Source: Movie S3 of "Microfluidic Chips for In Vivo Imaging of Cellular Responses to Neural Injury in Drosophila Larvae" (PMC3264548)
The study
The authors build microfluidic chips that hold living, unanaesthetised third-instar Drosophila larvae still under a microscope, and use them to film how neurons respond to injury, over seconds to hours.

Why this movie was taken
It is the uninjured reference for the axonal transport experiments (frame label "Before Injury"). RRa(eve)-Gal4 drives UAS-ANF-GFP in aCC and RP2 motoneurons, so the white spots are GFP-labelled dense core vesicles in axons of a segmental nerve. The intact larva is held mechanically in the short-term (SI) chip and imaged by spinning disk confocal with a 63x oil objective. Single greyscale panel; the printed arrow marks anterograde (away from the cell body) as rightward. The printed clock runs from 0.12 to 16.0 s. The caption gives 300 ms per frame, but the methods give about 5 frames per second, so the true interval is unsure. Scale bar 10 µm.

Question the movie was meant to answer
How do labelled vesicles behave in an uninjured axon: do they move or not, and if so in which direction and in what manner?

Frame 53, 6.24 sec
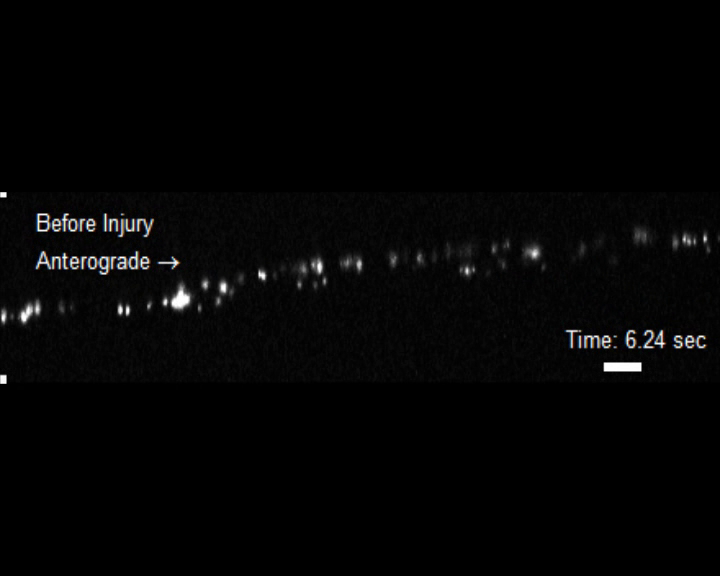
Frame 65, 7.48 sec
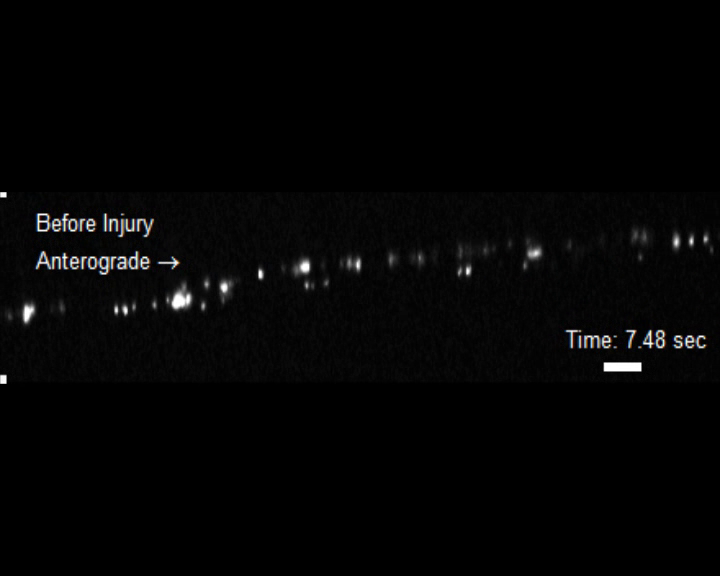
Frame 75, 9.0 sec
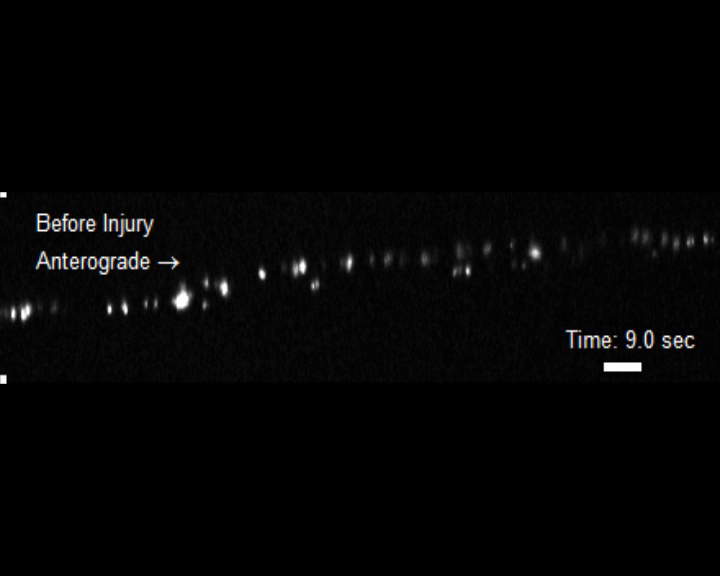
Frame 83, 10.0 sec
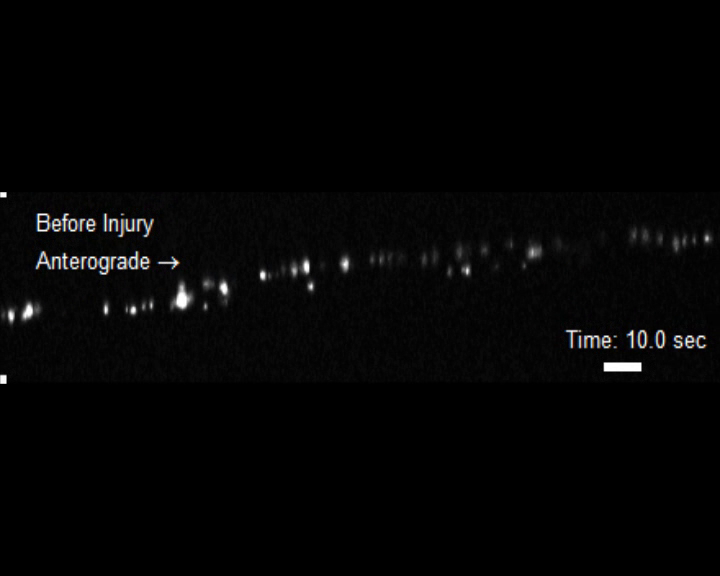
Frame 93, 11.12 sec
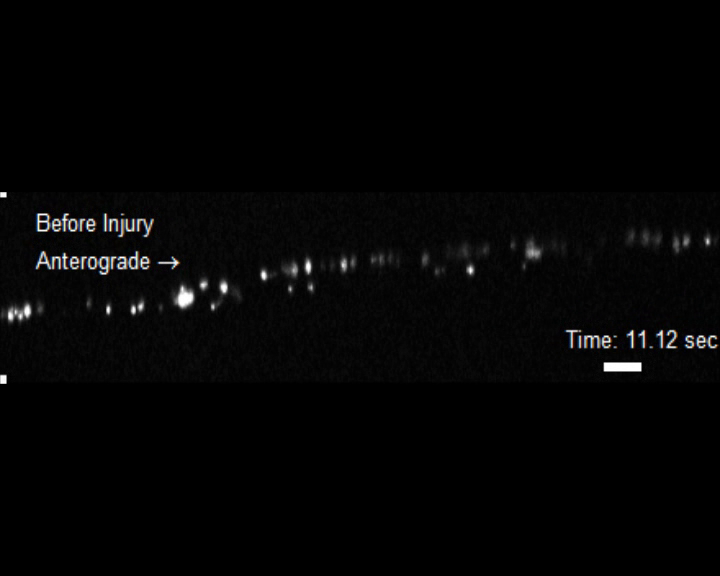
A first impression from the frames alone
Three vesicles, not two, gather at one point from both directions, hold together, then leave one at a time. Seen: the innermost off-row vesicle stays parked until about frame 50, then creeps outward about 4 µm. A second creeps inward about 2 µm. A third backs in from farther out, turns outward briefly near frame 61 and comes back. All three fall within about 2 µm at frames 68-76 and form one bright spot by frame 83. One leaves toward the cell body from frame 87, and the remaining spot resolves into two from about frame 102. Three separate vesicles are visible again by frames 116-126. My notes counted only two vesicles, so this corrects them. The slow, matching approaches and the roughly 1-2 s dwell make a simple fast crossing less likely. Inference: a local holding site (microtubule end, crossing or tether) could stop traffic of either polarity and release it singly. Chance overlap within one lane is the alternative.

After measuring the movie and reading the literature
Three vesicles meet, pause together, then separate
In a nerve of an uninjured fly larva, three transport vesicles shuttling back and forth in one lane met once, stayed together for about two seconds and then all left towards the cell body, but this single meeting does not show that anything at that spot held them.

The test a holding site most needs, mapping pauses against microtubule ends or stationary organelles, cannot be run on this single-label movie. The test that could be run came out against it: in this lane vesicles are paused in 35% of images when near another vesicle and in 44% when alone (P=0.77-0.87).

The observation itself stands. Dense core vesicles shuttle both ways along motor axons, and in this uninjured larva a thin lane below the main row carries three that can be followed almost throughout: two bright, one at about half their signal. The dim one waits at x=312-313, a bright one comes outward from its parking place at 297, and the other bright one arrives from farther out after a brief turn near frame 61. They stay within 2 µm for about 1.6-1.8 s. Summed signal is 7968±583 before, 7355-9049 merged and 9025±509 after, against about 6230 for the two bright ones alone. So the first reader's correction from two to three is right. Some details are not: the outward approach averaged 2 µm/s, the merged spot drifted 1.4 µm inward, and after the first departure the other two left nearly together.

This is one three-way meeting in one lane of one animal. Of three complete meetings in that lane, one was held and two were pass-throughs. Pause positions do not cluster (P=0.22), and shifting the tracks at random gives an equally long three-way meeting in 5-10% of trials, for an event picked by eye. In favour of a hold, the dim vesicle was already stopped, two vesicles stayed together for 20 images, and in a second lane the signal at x=467 stayed near 8400-9200 against about 5500 for the bright vesicle alone. Local references do not share the inward shift, so tissue movement is unlikely to explain it.

I favour ordinary stop-and-go traffic meeting by chance, with a local hold almost as likely. The source paper counts moving and stationary particles and prints an unannotated kymograph that I could not register to this movie. The nearest opened paper, PMC7873188, reports two-way pausing at microtubule ends with the same ambiguity between a stalled vesicle and a track end; cargos colliding, turning and jamming are described in cultured cells (PMC10645962), and stationary cargo stalling moving cargo is reviewed in PMC6823667. What remains is one clear in vivo example of a known kind.

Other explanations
1. Local hold by an already paused vesicle or by a track feature (microtubule end, crossing, unlabelled organelle): about 40%. For: V2 was already waiting at 312.6 for about 1.4 s when the others arrived; V3 had turned at about 311 earlier, f16-18; the 467 hold in the second lane. Against: everything listed FOR chance, above all that pausing is not raised at meetings. Mapping of track ends, the test it needs, cannot be run here.

2. Vesicles on different tracks or in different axons overlapping in projection: about 7%. All follow one thin lane, but it cannot be resolved as a single axon.

3. Shared displacement of axon or tissue: about 2% as the cause of the gathering. For: V1's steps correlate with a main-row spot (r=0.50) and a reference near 260 moves inward about 3-5 px. Against: over f96-106, when V1 moves inward 7 px, references near 295, 280 and 345 move +2.3, -1.3 and +0.8 px; and the three converge from opposite sides.

4. Only two vesicles, or main-row bleed-through: under 1%; rejected by signal and continuous tracks.

5. Fusion: under 1%; three spots of similar signals re-emerge.

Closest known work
NEAREST: PMC7873188 (opened, passages). C. elegans synaptic vesicle precursors of both directions pause at microtubule ends (about 73% traverse); it says a vesicle pausing where another is stalled may be stopped by the stalled one, and resolution cannot separate these. Same: short two-way pauses with pass-through and the same ambiguity. Differs: organism, cargo, mapped ends, rare reversals. Left as new here: one three-vesicle example in a fly larval motor axon.

PMC10645962 (opened, passages): cargos pause, turn, collide head-on, jam at cytoskeletal intersections and move on in tandem. Differs: label-free imaging in cultured cells, no axon.

PMC6823667 (opened, passages): review; stationary cargo, often at actin-rich regions, stalls moving cargo (citing Sood 2018, Che 2016). Neither primary paper was read; Che (PMC4695265) was unavailable.

PMC9718525 (opened, passages): NPY organelles in mouse axons in vivo overtake, pass, reverse and pause, and pause at synapses. No three-vesicle hold in the passages read.

PMC12772503 (opened, passages): Drosophila larval motor-axon dense core vesicle flux and static counts, including ANF-GFP; no meetings in the passages read.

PMC10662051 (abstract only): runs, pauses and reversals with purified dynein and kinesin-3.

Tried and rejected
- Two-vesicle count: rejected by summed signal.
- Clipping: lane maximum 246.
- Extra pausing near other vesicles: none, 35% against 44%, P=0.77-0.87.
- Fixed pause sites in the lane: P=0.22, small sample, weak test.
- Dwell longer than chance: P=0.05-0.10, tested after the event was chosen.
- Second-lane stop at x=524 as a gathering: withdrawn; the signal reaches 2480 at f65 (peak window, about the sum of the two arrivals) but averages 1789 and later 1509, near one vesicle.
- Second-lane stop at x=501: not checked as a gathering; its signal, 6544±1121, is close to the bright vesicle alone.
- Which bright vesicle left first: V1 and V3 differ too little in signal and the leaver rises from 2186 to about 3600. Left open.
- Common tissue shift: local references do not move together; large blobs range 6-8 px, sd 1.3-2.0.
- Registration with Figure 3A: failed.

